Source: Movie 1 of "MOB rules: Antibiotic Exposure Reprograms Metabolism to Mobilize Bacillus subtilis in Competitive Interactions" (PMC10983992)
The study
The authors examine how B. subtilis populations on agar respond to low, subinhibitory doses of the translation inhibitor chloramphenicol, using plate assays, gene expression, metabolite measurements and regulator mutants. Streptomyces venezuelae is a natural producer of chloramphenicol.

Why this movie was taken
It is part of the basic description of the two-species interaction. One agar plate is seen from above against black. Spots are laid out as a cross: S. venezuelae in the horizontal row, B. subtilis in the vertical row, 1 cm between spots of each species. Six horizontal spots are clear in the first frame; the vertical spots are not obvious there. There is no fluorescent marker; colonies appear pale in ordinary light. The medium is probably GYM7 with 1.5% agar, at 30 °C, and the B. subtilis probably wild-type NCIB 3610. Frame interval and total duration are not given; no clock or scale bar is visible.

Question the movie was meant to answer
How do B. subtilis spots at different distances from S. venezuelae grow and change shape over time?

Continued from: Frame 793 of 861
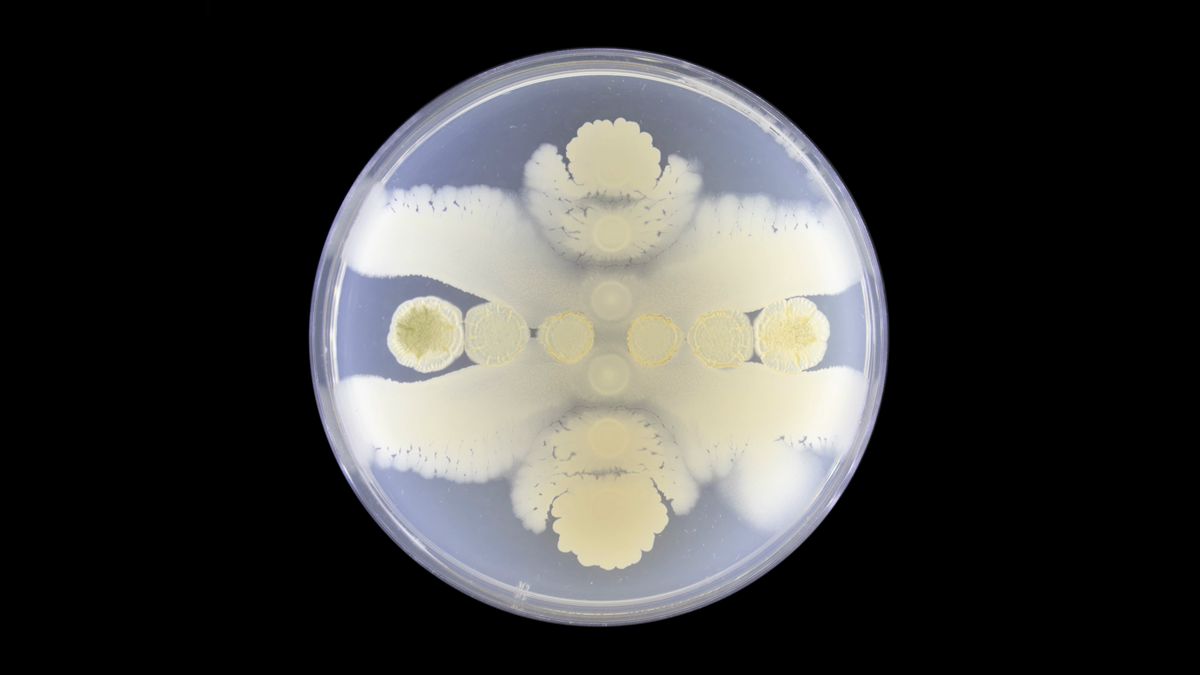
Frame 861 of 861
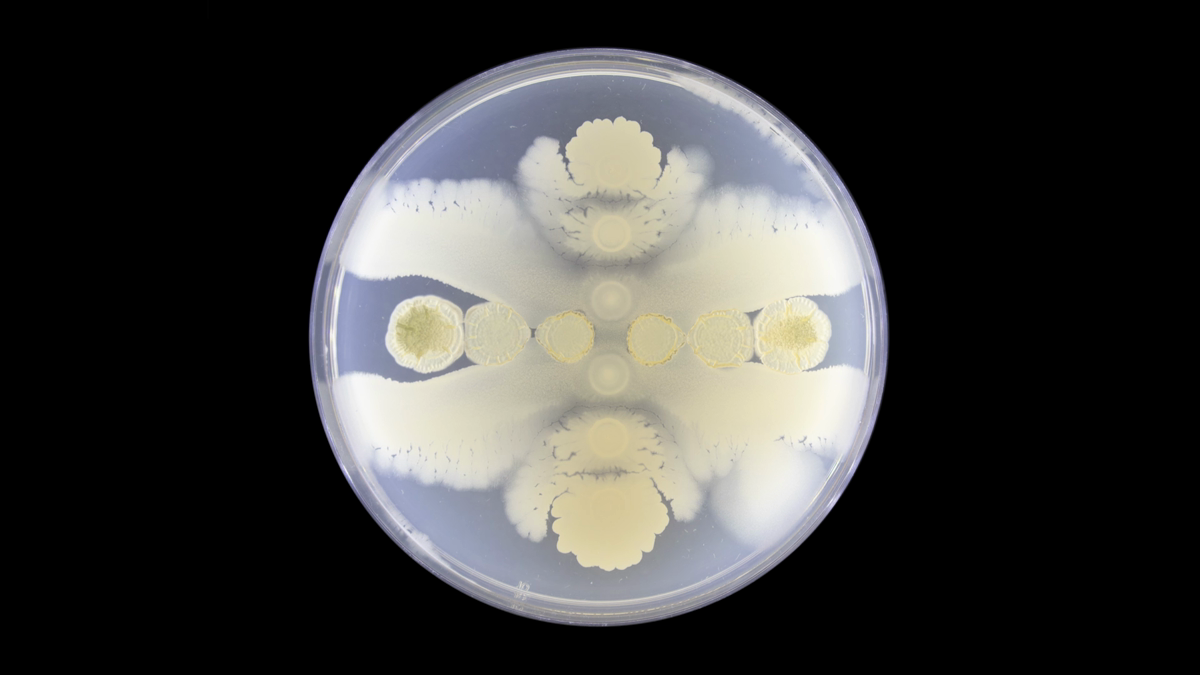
B. subtilis returns to thin, hazy spreading at several places at once. Along the dish wall its growth thickens inward as scallops but lengthens little, and a smaller patch becomes clear on the wall beyond another inner colony's flank. Two sites favour B. subtilis carried in meniscus fluid over a single contamination event, although identity remains unproven. The hazy tuft swells from the second colony's shoulder, and a feathery new fringe runs ahead of the old fingers on the adjacent inner colony's flank.

The breakaway fan, now spreading along the wall, gains roughly 2 mm against about 1 mm for ordinary fringes, a smaller lead than before. Fast spreading therefore newly arises far from Streptomyces. Several independent mutations seem less likely than a shared cause, perhaps surface fluid or chloramphenicol diffusing outward, though the first fan could still be a variant.

The lagging outermost Streptomyces darkens further at its centre, while the first has levelled off and both keep pale rims, again fitting an age-linked change. The wedges stay bare and the outermost B. subtilis colonies barely move. The movie ends with the early distance gradient preserved in colony form, consistent with a diffusing signal but not identifying chloramphenicol.

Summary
*Streptomyces venezuelae* forms rooted mycelial colonies that probably release diffusing products, chloramphenicol among them, while *B. subtilis* grows into surface colonies whose form depends on position. With no clock, I give times as frames; the 1 cm spot spacing gives distances. At frame 1 only Streptomyces is visible. By frame 109 all six *B. subtilis* spots have formed colonies without obvious delay, and the inner pair has begun to spread as thin sheets, first toward the producers. By frames 211–311 these run along the producer row while cells behind thicken them, as expected of sliding driven by growth and surfactant. The tips slow gradually, from about 9 to 6 mm per 100 frames, pass the last producers around frame 527 and reach the wall by frame 635. The second colonies form clefted fingers, later with hazy flanks, and the outermost stay compact and lobed. A flank bulge at frame 527 becomes a fast fan by 635, growth along the wall starts near frame 730, and a hazy tuft and new fringe follow. Streptomyces survives contact, but the enclosed innermost colonies stay smallest, while the outermost widen and darken centrally. Bare wedges beside them persist to the end.

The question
Clearly for growth and shape, only partly for distance as the cause. All six *B. subtilis* spots establish themselves, so Streptomyces does not prevent growth even nearby. The inner pair spreads farthest and fastest, the second pair is intermediate, and the outermost pair stays compact: frame 109 shows the divergence beginning, frames 311 and 527 show it best, and frame 861 shows it largely preserved. However, distance varies together with crowding, because neighbouring colonies block some directions, and nutrients probably differ too. This plate has no Streptomyces-free control and no measure of chloramphenicol. A companion movie labelled without and with chloramphenicol helps: the untreated colony grows lobed and clefted like the outer spots here, and the treated one starts smaller, then spreads as a smooth hazy disc like the inner ones. In earlier work chloramphenicol and a brominated derivative from *S. venezuelae* were identified as inducers of this sliding (PMC5821984). The movie therefore supports a diffusing signal, and chloramphenicol is its best candidate, without being identified here. The late fan also shows fast spreading away from the producers.

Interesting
The breakaway fan keeps outrunning its neighbours, two- to threefold. It could be a heritable motility or matrix variant, or locally wet agar. Other hazy outgrowths arise late at separate places, which favours a shared cause such as surface fluid or outward-diffusing drug. My confidence in a variant is therefore low to moderate; re-spotting and sequencing its cells would test this.

Streptomyces colonies may follow two fates. By frame 861 the outermost have dark, speckled centres, one about 100 frames behind the other, whereas those enclosed by *B. subtilis* look greyish and never darken this way. Spores of *S. venezuelae* are pigmented (PMC8788739), so the outermost may be sporulating while enclosed colonies stall or lyse; in *S. coelicolor*, surfactin blocks aerial growth. Confidence is low to moderate. Microscopy, spore counts and a surfactin mutant would test it.

The *B. subtilis* film beside the seams with the second colonies becomes steadily more translucent from about frame 311 onward, and by frame 861 is close to bare agar in places, while film farther away fades much less. Starvation, lysis or sibling killing could thin it. I am fairly sure of the thinning, unsure of the cause; viability staining and toxin or autolysin mutants would help.

